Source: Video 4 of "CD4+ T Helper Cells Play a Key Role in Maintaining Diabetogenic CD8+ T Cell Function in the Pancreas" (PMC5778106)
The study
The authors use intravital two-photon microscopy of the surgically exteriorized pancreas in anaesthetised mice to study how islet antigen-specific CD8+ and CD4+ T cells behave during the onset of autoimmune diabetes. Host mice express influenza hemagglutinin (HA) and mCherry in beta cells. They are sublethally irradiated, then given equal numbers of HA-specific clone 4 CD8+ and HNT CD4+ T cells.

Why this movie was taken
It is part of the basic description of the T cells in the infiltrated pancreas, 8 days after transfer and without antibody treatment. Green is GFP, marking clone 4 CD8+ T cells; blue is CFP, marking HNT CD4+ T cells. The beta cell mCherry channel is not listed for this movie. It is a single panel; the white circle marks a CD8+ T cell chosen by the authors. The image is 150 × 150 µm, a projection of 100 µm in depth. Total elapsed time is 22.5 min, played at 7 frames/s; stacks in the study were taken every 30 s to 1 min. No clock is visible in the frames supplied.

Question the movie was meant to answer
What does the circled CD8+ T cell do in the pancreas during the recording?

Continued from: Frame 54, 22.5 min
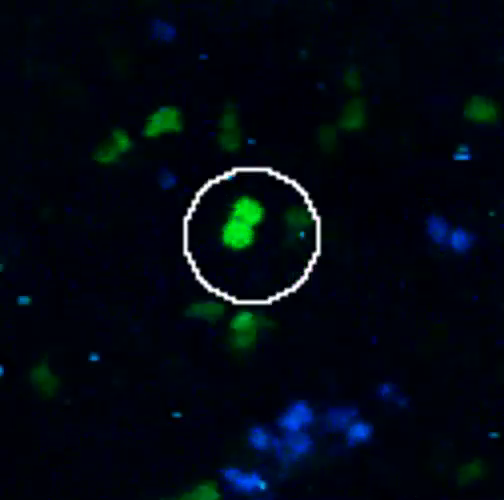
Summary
At 8 days, GFP+ clone 4 CD8+ and CFP+ HNT CD4+ effector T cells share the infiltrated pancreas. Their numbers there can rise by recruitment and by local division. The circled CD8+ cell is a smooth, non-crawling sphere about 11-12 µm across from 0 to about 10.5 min. This state was ambiguous at first but, in hindsight, fits mitotic rounding. Its small jumps are tissue movement, since another CD8+ cell makes them in step. The cell elongates at 11.0-11.5 min, is clearly furrowed by 12.6 min, and narrows to a thin waist at 14.1 min, as expected if an actomyosin ring tightens (PMC7423972). A passing CD8+ crawler obscures the cleft at 15.2 min, but it is visible again by 16.2 min. The two equal-sized daughters remain paired and unpolarised to 22.5 min.

Meanwhile, other CD8+ cells crawl at roughly 10-20 µm/min, with bursts near 25 µm/min, repeatedly extending fronts and retracting tails, while the CD4+ group largely stays put. A single CD4+ cell lengthens from about 15 min and becomes two paired bodies by 17.3 min, probably a second division. One small CD8+ cell comes apart into lobes near 9 min and stays lobed and in place to the end. The larger mass around it was overlap with passing cells, so whether that small cell is dying remains open.

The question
The circled CD8+ T cell divides in the pancreas, producing two similar-sized daughters. The movie shows this clearly. The sphere at 9.4 min, the elongated cell with a faint waist at 11.5 min, the two-sided cleft at 12.6-13.6 min and the paired daughters from 16.2 to 22.5 min form one continuous sequence. The crawler's overlap at 15.2 min interrupts the view but not the outcome. Chromosomes are unlabelled, so mitosis is inferred from shape, and final abscission is not resolved. One event shows that CD8+ cells can proliferate at the site of infiltration; it gives no division rate and does not show that islet antigen triggered it.

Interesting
First, the daughters stay paired without crawling for about 10 min after furrowing began, while neighbours migrate. A persistent bridge, adhesion or slow rebuilding of polarity could delay their return to patrol. In cultured human cells the cutting machinery gathers at the bridge for about an hour before abscission (PMC4312039), so a bridge here would not be surprising. The pairing is clear, its cause unknown. Longer imaging with a membrane or midbody reporter, or bleaching GFP in one daughter, would test this.

Second, the CD4+ group persists while CD8+ cells roam: after 5 min about 40% of the area covered by the group at the two times is shared, against under 10% for the CD8+ cells other than the dividing one. Antigen-presenting cells may hold CD4+ cells there, or the tissue may confine them. I am fairly sure of the contrast, but not of the cause. Imaging CD11c-reporter mice and blocking MHC class II would help.

Third, the single CFP+ body lying away from the group probably divides. It is compact and nearly stationary for about 14 min, lengthens along one axis from 11 to 14 µm between 14.1 and 16.2 min, and is two touching bodies from 17.3 min to the end. Its summed CFP does not change as it splits, and no other CD4+ cell is seen arriving, which argues against a newcomer. The halves are unequally bright at first and no clean furrow is resolved, so two cells overlapping in depth are not excluded. Individual z-planes and a Fucci or histone reporter could settle this.

